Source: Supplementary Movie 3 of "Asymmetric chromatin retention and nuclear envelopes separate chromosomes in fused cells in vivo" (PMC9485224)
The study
The authors use a 532 nm pulsed laser to make a small lesion between a neuroblast (NB, a large neural stem cell) and a neighbouring ganglion mother cell (GMC, its smaller differentiating daughter) in intact, dissected third-instar Drosophila larval brains. GMC chromatin can then enter the neuroblast, giving a hybrid cell. They ask how such cells handle chromosomes from two cell types.

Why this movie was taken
It shows a wild type NB-GMC hybrid cell; Movie 2 is the unfused control. Cyan is His2A::GFP (histone, chromatin); white is mCherry::Jupiter (microtubules). Surrounding cells are labelled too. After a title card there is one merged spinning-disc view. The card says blue arrows mark NB chromatin and red arrows GMC chromatin. The clock, apparently h:mm:ss, reads 1:00:00 in the last frame; its starting value, the frame interval and the cell cycle stage at fusion are not certain. The scale bar is probably 5 µm, as in Movie 2.

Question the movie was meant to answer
Where do the NB and GMC chromatin go in the hybrid cell over time, and how are the microtubules arranged around them?

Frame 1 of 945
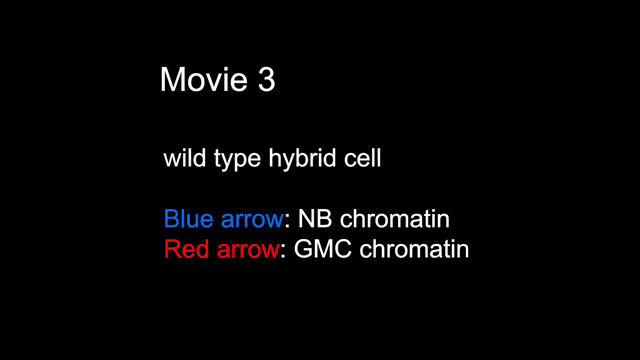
The system is a larval fly neuroblast that has been joined to one of its own daughters. A neuroblast normally divides asymmetrically: its apical centrosome stays active through interphase, the spindle lines up with the apical-basal polarity axis, and division yields a large self-renewed neuroblast and a small GMC, which usually divides once more to give neurons or glia. The two cells carry the same genome but differ in fate, chromatin state and probably cell cycle timing.

Laser fusion puts both chromosome sets into one cytoplasm, under shared mitotic kinases and checkpoint signals. His2A::GFP will report where chromatin lies and how condensed it is, but it labels both sets alike, so their identity rests on the authors' arrows. Jupiter will show whether microtubules form one common spindle or separate arrays. If the sets differ in condensation, kinetochore attachment or centrosome association, they could stay apart; if not, they could mix on one metaphase plate.

No cell is visible yet: this frame is a title card naming a wild type hybrid and the two chromatin sources. The cell cycle stage, the separation of the chromatin and the state of the spindle therefore remain open until imaging begins.

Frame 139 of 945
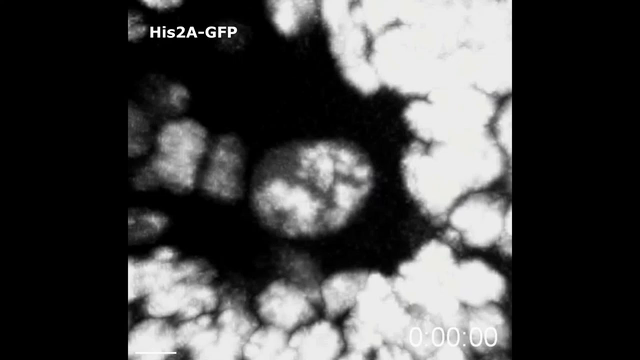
The neuroblast is still in late interphase or, more likely, early prophase, with its chromosomes enclosed in one large nucleus. His2A::GFP is gathered into coarse clumps, suggesting that condensation has begun. Fainter histone signal fills the spaces between them and stops sharply at the nuclear border, so the envelope is probably still holding back soluble histone. The chromatin-poor area at one side is probably the nucleolus. The broad dark zone around the nucleus would be the neuroblast's cytoplasm.

Two smaller, more evenly labelled nuclei lie in a row beside it, as expected for recent GMC daughters. The nearer one is a plausible fusion partner, but no arrow identifies it, and histone alone cannot show whether the membranes between the cells have opened. At time zero, therefore, no GMC chromatin can be recognised inside the neuroblast. Only the histone channel is shown here, so the centrosomes and microtubules cannot yet be judged.

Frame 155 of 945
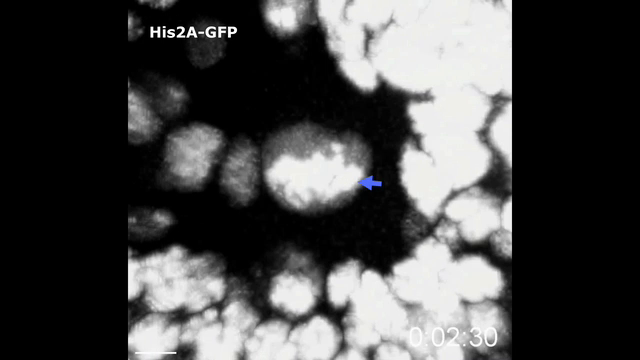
The neuroblast is moving through prophase. Within a minute its coarse clumps become thick, separate chromosome segments, and by 2:30 these have drawn together into a compact, irregular mass on one side of the nuclear region. Condensin and mitotic kinases probably drive the compaction, and attachment of chromosomes to the envelope could hold the mass to one side. Some neighbouring nuclei brighten too, so the change in shape is better evidence than brightness.

Soluble histone still fills the rounded space around the chromosomes with a sharp edge, so the nuclear barrier still holds and the cell has probably not yet reached prometaphase. Neuroblasts keep envelope sheets around their chromosomes through mitosis, but those sheets lose their pore complexes, become fenestrated and stop acting as a diffusion barrier (PMC8491657). A retained histone pool therefore points to an envelope that has not yet been opened.

The arrow identifies this mass as neuroblast chromatin. The nearest small nucleus now lies almost against the neuroblast's nuclear region but stays dim and evenly labelled, with no sign of condensation. If it is the fused GMC, it has not visibly responded to the neuroblast's mitotic state, and closeness alone does not prove fusion.

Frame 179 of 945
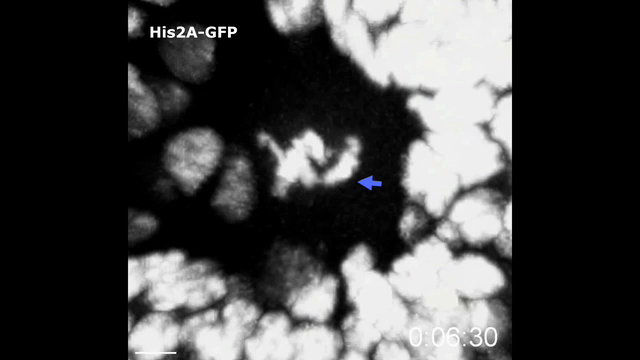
The neuroblast has broken down its nuclear barrier and entered prometaphase. Up to 5:00 the chromosomes only loosened slightly, with gaps opening between them, while soluble histone stayed inside a sharp border. By 6:00 most of that pool had gone and the border with it, leaving bright, bent chromosome arms in dark cytoplasm. Loss within a minute fits Cdk1-driven dismantling of the pores and opening of the envelope, letting free His2A::GFP dilute into the large cytoplasm. Envelope sheets may remain around the chromosomes, as known in other neuroblasts (PMC8491657), but they no longer retain histone.

The projecting arms probably reflect early microtubule capture and pushing, but no metaphase plate has formed and the spindle is not shown.

The adjacent small nucleus keeps its dim, even chromatin and its outline. Mitotic cytoplasm usually forces condensation in a nucleus that shares it, so this cell is probably still separate, or too recently joined to have responded. No GMC chromatin is marked yet.

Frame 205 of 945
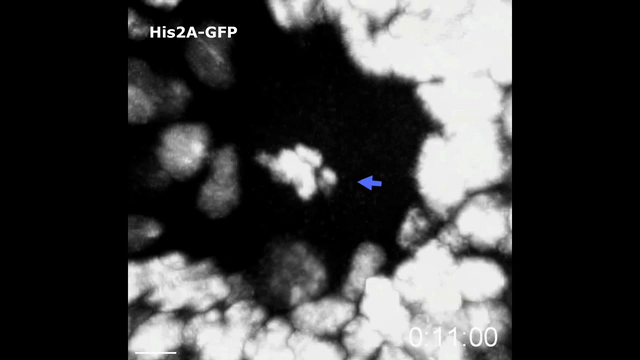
The neuroblast's chromosomes are congressing through prometaphase: the broad, open array of bent arms draws into a compact mass, about a third narrower across. Until 7:00 the array barely changes. From 8:00 the arms regroup, and by 9:00-10:00 several rods lie roughly parallel on the side away from the small nuclei. By 11:00 most chromatin has merged into one oblique block, with one small condensed piece still apart. Kinetochore capture and opposing spindle forces probably drive this, though no spindle is shown. The separate piece may be a late-aligning chromosome or an arm partly out of focus. About five minutes after envelope opening, there is still no clean plate and no anaphase, which is not unusually slow for a neuroblast.

The adjacent small nucleus becomes narrower and pear-shaped, perhaps squeezed by its neighbours or seen in a slightly different plane, since other nuclei change too. Its chromatin remains dim and uncondensed, so nothing yet shows exposure to mitotic cytoplasm, and no GMC chromatin is marked.

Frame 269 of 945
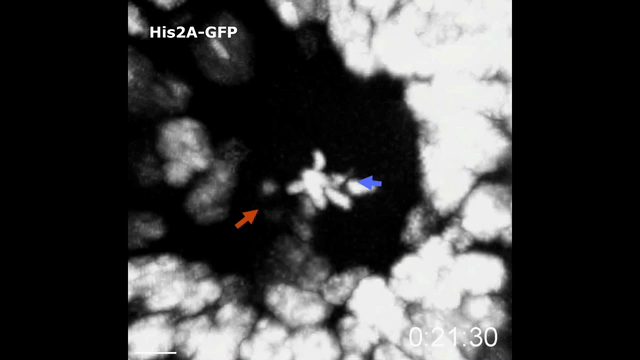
GMC chromatin now appears inside the hybrid cell while the neuroblast is still in mitosis. A faint speck at 13:30 is followed by several dim pieces, which the authors' arrow begins to mark at about 14:30. They separate into a small outer spot and a larger inner lump, and both move toward the neuroblast's chromosomes. By 21:30 the spot sits just beyond their edge, while the upper part of the lump meets the lower arms in projection. The pieces look condensed but blurred and dim, so they may be partly out of focus or less compacted. Microtubule capture or cytoplasmic flow could be drawing them in.

The pear-shaped nucleus I had considered as the partner stays intact, so it is probably not the source. The pieces emerge beside a larger dim nucleus on the neuroblast's other side. That nucleus remains rounded after they leave, so it may be a bystander and the chromatin may have come from another plane.

The neuroblast's own chromosomes stay compact until about 15:30 and briefly form a bar, then splay into a rosette of arms. They may be losing alignment, or the spindle may be tilting so that a plate is seen nearly end-on. With no anaphase about 15 minutes after envelope opening, the spindle checkpoint is probably active, perhaps because of unattached chromosomes or laser damage.

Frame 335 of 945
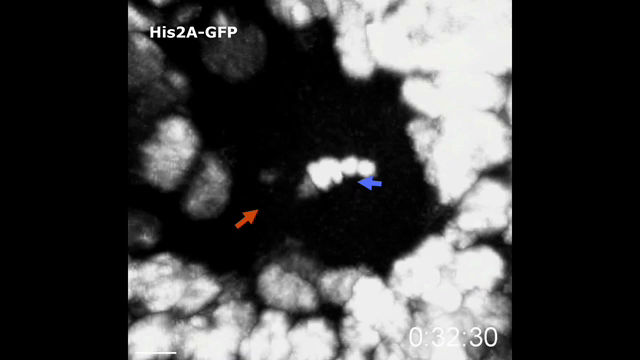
The neuroblast's chromosomes now line up in a curved row resembling a metaphase plate, about 27 minutes after envelope opening. Their arms stay splayed until 25:00, regroup from 27:00 and form the row mainly between 31:00 and 32:30. Kinetochores probably gained balanced attachments to opposite poles, although some of the change could be a spindle tilting from an end-on to a side view.

Some GMC chromatin stays with this row. A dim lump sits just below the lower arms, a faint strand links the two in most frames from about 25:30, and as the arms regroup the lump comes to lie against one end of the row. It stays fainter and distinguishable, so contact is not yet mixing. Capture by the same spindle is possible, though microtubules are not shown. A smaller, fading piece remains well apart, probably unattached or out of focus.

No sister chromatids separate. Any unattached kinetochores on either set could be keeping the shared checkpoint active.

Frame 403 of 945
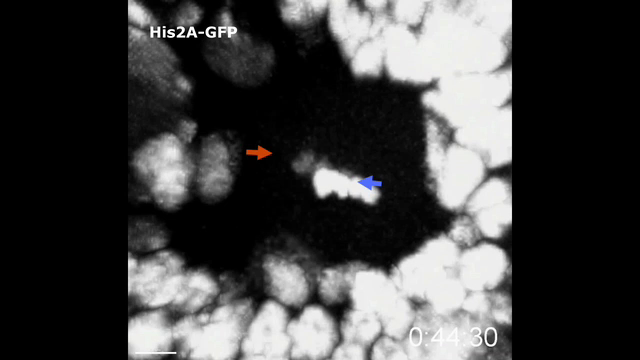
The hybrid cell is held at metaphase, with both chromatin sets moving as a unit but not mixing. The neuroblast's plate swings through roughly 30-35 degrees between 34:00 and 44:30, and the dim GMC lump stays at the same end, swinging with it. The nearby small nuclei do not turn the same way, so tissue drift alone is unlikely to explain this. The spindle probably rotated, carrying GMC chromatin attached to it or to the plate, which strengthens the case for a mechanical link between the two sets, though microtubules remain unseen.

Gaps open within the plate at 36:00 and again around 40:00, then close into a tight, straight bar by 44:30, so chromosomes are still adjusting their alignment. Fainter fragments beyond the lump come and go and are no longer clear at the end; they may have joined it or left focus.

About 39 minutes after envelope opening, no chromatids separate. The unfused control neuroblast takes about seven minutes to reach anaphase, and other work gives six to seven minutes from envelope breakdown to mitotic exit (PMC4660220). The checkpoint is therefore probably still active, perhaps because of poorly attached GMC kinetochores.

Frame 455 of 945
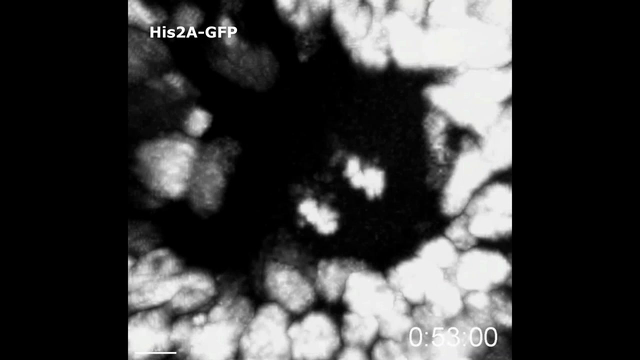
The hybrid cell has entered anaphase, about 46 minutes after envelope opening. The neuroblast's plate tilts slightly further until 50:00 and thickens by 51:30, perhaps as chromatids begin to part. By 53:00 two similar chromosome sets lie about 7 µm apart, if the scale bar is 5 µm, having separated across the plate's former long axis. Such an abrupt, balanced split suggests that the checkpoint was satisfied late, releasing the APC/C to trigger cohesin cleavage, although slippage cannot be excluded.

The dim GMC lump stays beside the same end of the plate until 51:30. A faint patch then accompanies the matching end of each separated set, so GMC chromatids were probably pulled apart at the same time, by the same or a parallel spindle. Both patches remain dim and lateral, so the two chromatin types share anaphase timing without obvious mixing. No arrows mark these patches, and microtubules are not shown, so their identity and the spindle arrangement remain inferred.

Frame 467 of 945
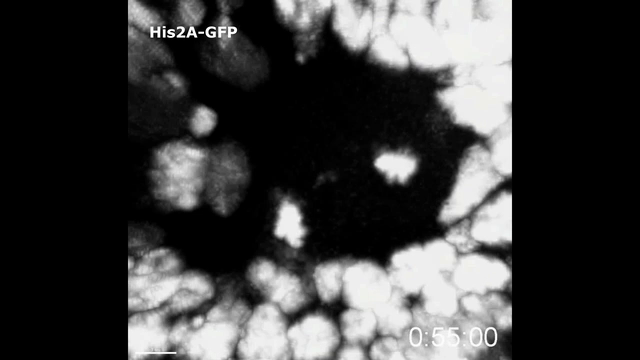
The hybrid cell is completing anaphase, driving the two chromosome sets from about 7 to 15 µm apart in two minutes (if the scale bar is 5 µm). Separation is fastest in the first 30 seconds, then slows. Kinetochore microtubule shortening and spindle elongation probably both contribute, but microtubules are not shown. Both sets tighten into similarly sized masses, while cytokinesis cannot be judged from histone.

The division is not perfectly clean. A faint chromatin fragment stays in the midzone from 53:30, on the side where the GMC lump lay. Its position suggests GMC origin, perhaps through merotelic attachment, no attachment or laser damage. The sets also tilt out of parallel, their GMC-side ends staying closer together, as if that chromatin lags or the spindle is bent. Dim patches remain along the GMC side of the sets, but by 55:00 are harder to tell from them. My earlier suggestion of synchronous GMC segregation therefore holds, at best, for only part of that chromatin.

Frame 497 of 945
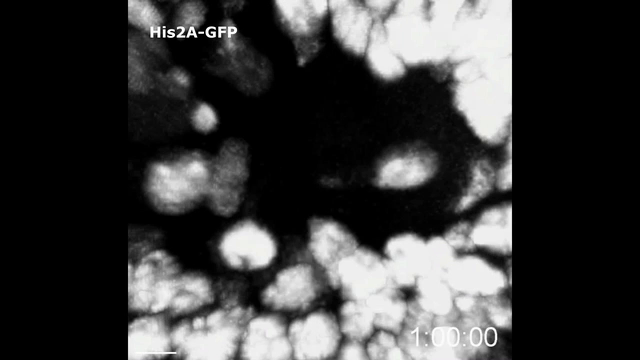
The hybrid cell is in telophase, and its two daughters are rebuilding nuclei. The sets move from about 15 to 21 µm apart (if the bar is 5 µm) and widen into smooth-edged ovals, suggesting envelope resealing, chromatin loosening and histone import. From 57:30 the nucleus in the large clear cytoplasm dims and gains a soft halo, while the one beside the small nuclei stays brighter. Weaker histone signal on the neuroblast side is seen in normal divisions (PMC8491657), so polarity may have survived fusion.

The sizes are less normal. The nucleus beside the small cells also expands, and at 1:00:00 the two profiles are similar, about 35 and 30 µm². Normally the neuroblast nucleus is already several times larger in volume when it reseals and then outgrows its sibling; nuclei grow alike when cytokinesis is delayed (PMC8491657). A slow or altered cytokinesis could therefore be at work here, although these are single-plane areas and membranes are not shown.

The nucleus beside the small cells also turns as it moves outward, and a neighbouring nucleus pushes toward the space between the daughters, as if following an ingrowing furrow.

The midzone fragment does not clearly enter either nucleus. From 57:30 it stretches into a faint strand toward the neuroblast-like nucleus, probably lagging or tethered chromatin. The other GMC patches can no longer be distinguished, so whether they mixed within the new nuclei or left focus remains open.

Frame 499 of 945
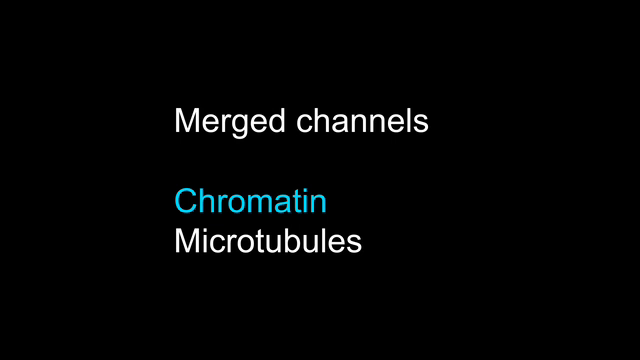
The hybrid cell does nothing new here: the histone-only view ended at 1:00:00 with two daughter nuclei re-forming and a faint chromatin fragment still outside both. A title card now introduces the merged channels, which probably replay the same division with Jupiter added, so any return to an intact nucleus would be a replay, not a second cycle.

Microtubules can test what histone left inferred. If one spindle captured both sets, the dim GMC lump should sit within or against its fibres, and turn with it during the long metaphase. A separate array around the lump would instead mean that the two sets shared anaphase timing but not a spindle. Fibres missing from the lagging fragment would favour failed attachment, while fibres from both poles would suggest merotely. The central spindle should also show where the cell divided.

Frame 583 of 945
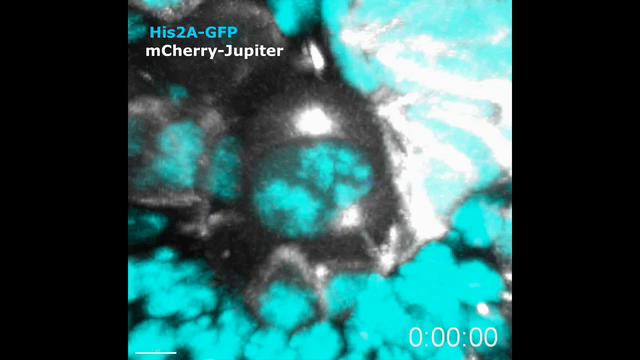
The replay returns to time zero, and Jupiter shows that the neuroblast is already in prophase, settling the interphase-or-prophase question. Two separated microtubule asters flank its nucleus, about 12 µm apart if the scale bar is 5 µm, while the nuclear interior has no obvious fibres, as expected with the envelope still closed.

The asters are unequal: a large, bright one sits in the broad cytoplasm, and a smaller one lies against the far side of the nucleus. In normal neuroblasts the apical centrosome nucleates more microtubules than the basal one, so the larger is probably apical and intrinsic polarity is intact. They are not yet directly opposite, so final spindle alignment probably lies ahead.

The small nuclei beside the neuroblast show only faint surrounding microtubules, and no fibres clearly link them to either aster. Other bright foci lie outside the neuroblast's clear cytoplasm and probably belong to neighbours. No GMC-derived aster can be assigned to the hybrid yet.

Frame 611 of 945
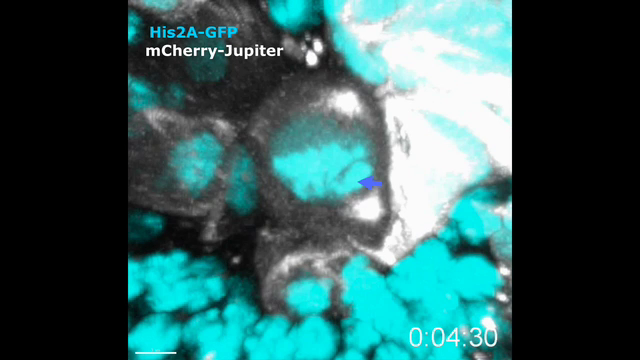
The neuroblast is preparing its spindle poles while its nucleus is still closed. The smaller, probably basal aster strengthens within the first minutes until it nearly matches the apical one by 4:30, which fits centrosome maturation, when Polo and Aurora A activity recruits more microtubule nucleators. In normal neuroblasts the basal centrosome also becomes a microtubule-organising centre only in prophase (PMC7433902). The asters stay about 13 µm apart (if the bar is 5 µm), but both shift toward the side away from the small nuclei in the row, so neither pole obviously captures a GMC.

The chromosomes compact nearer the basal aster, leaving soluble histone in a cap on the apical side. Jupiter shows no clear fibres among them, so condensation and envelope tethering explain the gathering better than spindle forces.

Below the neuroblast, the dark gap beside a microtubule-rimmed cell fills with Jupiter signal from about 1:00, and by 2:00 the signal has the outline of a small cell with a bright edge. Between about 3:00 and 4:30 the dark line between this cytoplasm and the neuroblast's disappears, leaving continuous grey. This could be the fusion opening to a GMC, but a shift of tissue into the plane could look the same. The bright nucleus beside it stays intact, and no third aster clearly joins the neuroblast.

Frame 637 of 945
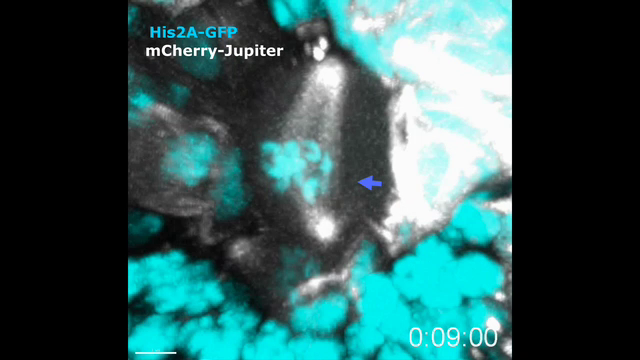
The neuroblast builds a bipolar spindle once its nucleus opens. As soluble histone disperses by 6:00, Jupiter shows bright asters but few fibres. Fibres extend from the apical aster at 7:00 and form a cone reaching the chromosomes by 8:00, supporting microtubule capture as the cause of their regrouping. No separate array surrounds part of the marked neuroblast chromatin.

Between 8:00 and 9:00 the poles abruptly separate from about 15 to 19 µm (if the bar is 5 µm) and become more directly opposed. The chromosomes stay compact, so this is not anaphase. The apical half-spindle is longer, perhaps from intrinsic asymmetry or incomplete congression.

The small cell profile that seemed to open into the neuroblast changes at the same time. From about 5:30-6:30 its bright edge gives way to a discrete Jupiter focus at its corner, and its hazy signal then fades to match the neuroblast's cytoplasm. This fits a GMC centrosome maturing as mitotic kinases reach it, and newly opened space could have let the spindle lengthen. The focus has no visible link to either chromatin set. A dim nucleus becomes clearer beside it in this view, but histone alone showed it there from the start and it stays uncondensed, so it may be a neighbour.

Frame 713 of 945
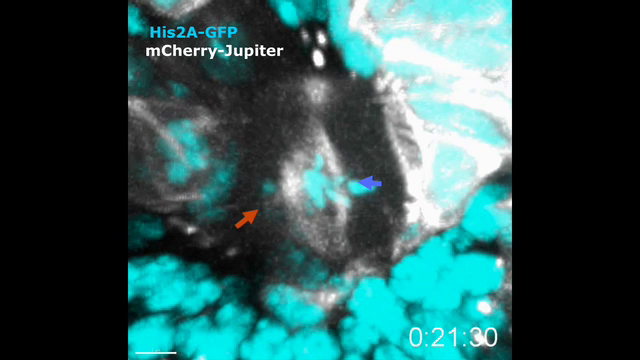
The hybrid cell gains a second microtubule array, probably GMC-derived, which comes to lie against the neuroblast spindle. Until 13:00 the neuroblast has one bipolar spindle with its chromosomes gathering near the equator, while the small Jupiter focus noted earlier stays outside. From about 13:30 two things happen separately: the focus moves toward the spindle, and a fibre band appears below it, running from the basal pole out to dim GMC chromatin. This supports the focus being a GMC centrosome, now active in shared mitotic cytoplasm, while the band suggests that the neuroblast's basal pole has captured GMC chromosomes.

By about 17:00 the focus reaches the GMC-side end of the neuroblast chromosomes. The band swings upright as if hinged at the basal pole, its free end meets the focus at about 18:30, and by 21:30 the array lies along the spindle's flank. Motors that crosslink and slide microtubules, or dynein focusing the poles, could draw the arrays together. The joined end stops near the neuroblast chromosomes, short of the apical aster, so the result may be tripolar.

The neuroblast chromosomes splay as the focus arrives, making an extra pole's pull a better explanation than simple tilt. GMC chromatin lies on both sides of the swinging band: a small spot outside it and a larger lump between it and the neuroblast spindle. Capture by one shared spindle was therefore too simple: the arrays begin separately.

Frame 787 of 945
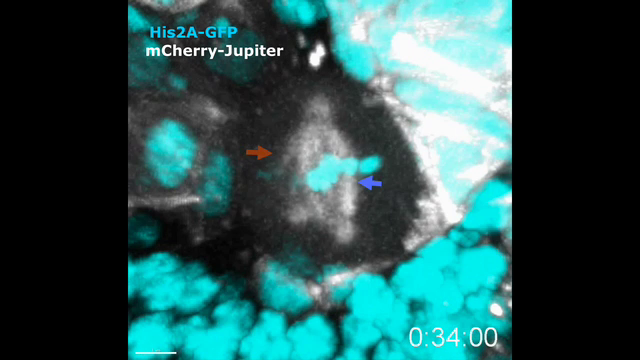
The hybrid cell keeps two linked microtubule arrays rather than merging them, and the GMC-side pole moves along the spindle flank while the neuroblast chromosomes align. Until about 29:30 the probably GMC-derived band runs along the flank, joined to the neuroblast spindle basally, while its broad apical end stops short of the apical aster. The pole-to-pole distance meanwhile falls from roughly 19 to 16 µm (if the bar is 5 µm).

From about 30:30 the bright end of the band slides toward the basal pole. It passes the equator by 32:30 and by 33:30-34:00 is a separate focus only a few micrometres from the basal pole, giving the basal side two ends. The band probably loses its hold on the apical side and is reeled in by motors working on shared fibres, such as dynein or a minus-end-directed kinesin, although movement through the focal plane could contribute.

The neuroblast chromosomes shift from a mass elongated along the spindle to a crosswise row during the same minutes. The earlier splaying was therefore probably a real congression problem, and it eases as the extra pole leaves the apical flank. The row is lopsided: one end crosses the fibres opposite the GMC side and projects into cytoplasm.

Dim GMC chromatin remains at the flank, close to the row but not merged with it. Three-pole tension could help prolong metaphase.

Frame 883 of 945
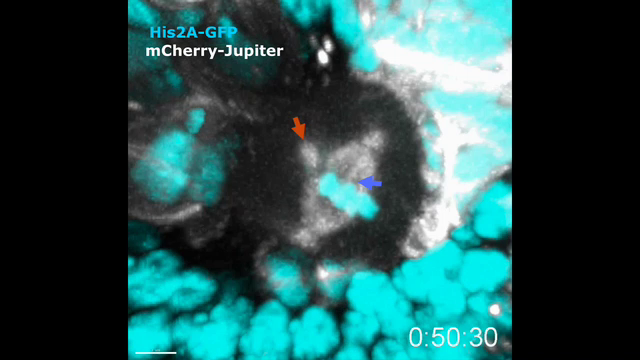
The hybrid cell keeps a neuroblast spindle and a lateral GMC-side array joined mainly at the basal pole, making a lopsided, tripolar arrangement. The third pole, which had slid close to the basal pole, moves back along the GMC flank: it reaches the equator between 36:00 and 37:00 and lies slightly to its apical side by about 38:00. Fibres link it to the basal pole while the main spindle stays tapered. Such back-and-forth movement suggests competing pulls rather than a fixed attachment. The array lies close along the flank at 42:00, then its free end splays away, leaving an obvious third pole by 47:30.

Dim GMC chromatin lies in the cleft between this third pole and the apical half-spindle, near the plate but unmixed. Shared fibres probably keep it there.

Between 42:00 and 47:30 the main spindle tilts about 30 degrees, and the neuroblast plate turns with it, straightening and staying crosswise. Uneven cortical dynein pull or the extra array could cause this. The plate's far end still projects beyond the fibres, yet most neuroblast chromosomes appear aligned despite the third pole.

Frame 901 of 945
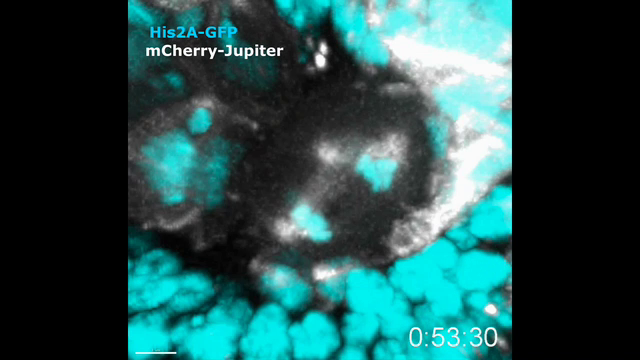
The hybrid cell enters anaphase with three spindle poles, yet its neuroblast chromosomes split between only two. The plate thickens from 51:30 to 52:00 and parts by 52:30; a minute later the sets are about 10 µm apart (if the bar is 5 µm). Because the apical and basal poles separate by only about 2 µm over that minute, kinetochore-fibre shortening probably drives most of this movement. The third pole receives no bright set of its own, so most kinetochores were probably already bioriented when cohesin was cut.

The GMC-side end of the apical set juts toward the third pole, which could explain the tilt seen earlier if some kinetochores are also attached there.

At anaphase onset Jupiter signal also bridges the third and apical poles, and by 53:30 a faint fibre band joins the third pole to the basal side, so the third pole is linked to both others. Dim chromatin lies between the third and apical poles and also beside the basal set. This fits GMC chromatids separating at about the same time on a flanking array that shares the basal pole, favouring linked arrays over one merged spindle, although these faint patches carry no arrows.

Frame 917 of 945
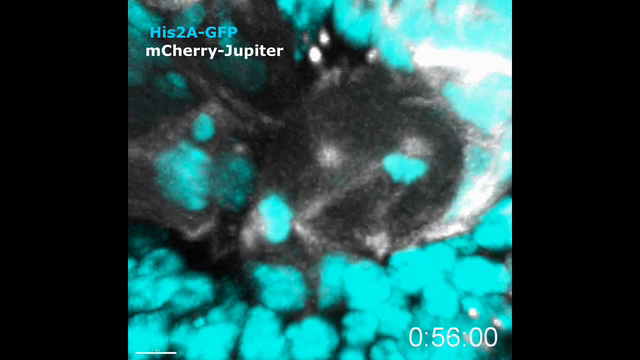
The hybrid cell shifts from pulling chromosomes poleward to elongating its spindle. The apical and basal poles move from about 16 to 21 µm apart (if the bar is 5 µm), which could account for about two thirds of the sets' separation from 10 to 17 µm. Midzone motors such as kinesin-5 and cortical dynein probably drive this.

The third pole hardly moves. At 54:30 fibres still join it to the basal side, but by 55:30 that band is barely visible, while a central spindle connects the two neuroblast sets. The flanking array therefore shares early anaphase but not clearly the elongation.

Central fibres narrow beside the basal set, suggesting an ingressing furrow displaced basally, as in normal neuroblast division. If so, the larger daughter would inherit the extra pole.

Dim GMC chromatin beside each set becomes indistinguishable from it by 55:30, through joining or loss of focus. A faint speck near the third pole probably matches the lagging fragment. The new focus at the lower cortex may belong to a neighbour.

